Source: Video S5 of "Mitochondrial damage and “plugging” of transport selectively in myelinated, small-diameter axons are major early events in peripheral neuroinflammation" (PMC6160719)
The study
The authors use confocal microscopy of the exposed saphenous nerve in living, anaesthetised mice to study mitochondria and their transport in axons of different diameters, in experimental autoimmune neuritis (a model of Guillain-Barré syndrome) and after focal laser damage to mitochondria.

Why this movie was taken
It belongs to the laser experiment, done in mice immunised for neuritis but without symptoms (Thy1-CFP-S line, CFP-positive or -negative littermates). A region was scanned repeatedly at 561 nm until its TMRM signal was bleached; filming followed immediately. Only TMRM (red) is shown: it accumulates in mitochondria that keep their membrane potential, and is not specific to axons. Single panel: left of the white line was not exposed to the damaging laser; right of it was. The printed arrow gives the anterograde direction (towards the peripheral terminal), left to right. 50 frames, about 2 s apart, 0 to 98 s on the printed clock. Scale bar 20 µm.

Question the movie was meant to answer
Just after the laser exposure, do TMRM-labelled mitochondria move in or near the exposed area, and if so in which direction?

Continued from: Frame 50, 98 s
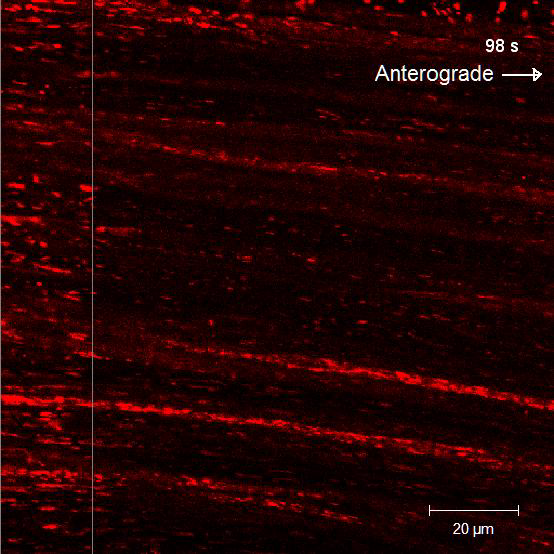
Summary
Axons keep most mitochondria docked to supply local ATP, while kinesin and dynein move a minority along microtubules. TMRM shows which mitochondria are charged. At 0 s, mitochondria on the unexposed proximal side hold TMRM, while most exposed fibres keep only specks, through bleaching, loss of potential or both. A few slender, mitochondria-packed profiles remain bright inside the exposed stretch.

Most rods beside the boundary and a compact mitochondrion just inside it stay docked, and the nerve does not slide. Among them, charged mitochondria move anterogradely from the first seconds to the last, in all the slender profiles and in several darker fibres. They travel mostly at 0.2–0.7 µm/s, stop and restart independently, and pass docked neighbours. One mitochondrion in the lowest profile moves about 18 µm between 8 and 62 s; a lone one in a dark area moves about 16 µm between 44 and 88 s; another in a fine fibre moves about 20 µm before nearly halting at 76 s. Several are seen on both sides of the line and so enter the damage, at about 65, 74–76 and 78 s. Most exposed fibres never regain strong TMRM signal, and no loss of potential visibly spreads proximally.

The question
Yes. TMRM-labelled mitochondria move near the boundary, across it and within the exposed area, and the direction is overwhelmingly anterograde. Of about 300 directed track segments, all but about ten run toward the terminal; one organelle may supply several segments, and the few retrograde ones are no more than chance linking would give. The clearest entries are in the lowest profile (about 65 s), a fine fibre beyond the fainter profile (about 78 s) and a cluster in the boundary-crossing profile (66–82 s). Kinesin is the likely motor, inferred from direction and speed. The speeds resemble those in resting saphenous axons, which average about 0.3 µm/s (PMC3876979). No retrograde mover could be followed reliably, but this does not exclude one: mitochondria returning from the exposed stretch could be uncharged or bleached and invisible with TMRM. The frames at 0 and 98 s show that most exposed fibres remain depleted.

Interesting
First, slender profiles keep TMRM beside depleted fibres, for example at 0, 52 and 98 s, and carry continuous traffic, so they contain axons. They are probably Remak bundles of thin unmyelinated axons, where mitochondria are known to be more densely packed than in myelinated axons (PMC3876979). Whether they resist the light, received less of it, or are refilled by transport is uncertain. Axonal and Schwann cell markers, z-stacks and measured light dose would help separate these.

Second, the traffic is almost one-way, although mitochondria move both ways in saphenous axons (PMC3876979). I am confident of the bias in the visible organelles. Dark retrograde mitochondria are the simplest explanation; a real shift of transport after damage is a guess. A potential-independent mitochondrial label would test this.

Third, mitochondria keep their charge and their motors keep working for many micrometres inside the exposed stretch, as the lone movers from 44 s onward show, so in those axons the tracks and ATP remain sufficient. Proximal to the line TMRM declines by only about 6% over the movie, probably imaging bleaching, so damage does not spread quickly. The arrivals are too few to restore most fibres in 98 s; longer filming with an ATP sensor would show whether they eventually do.

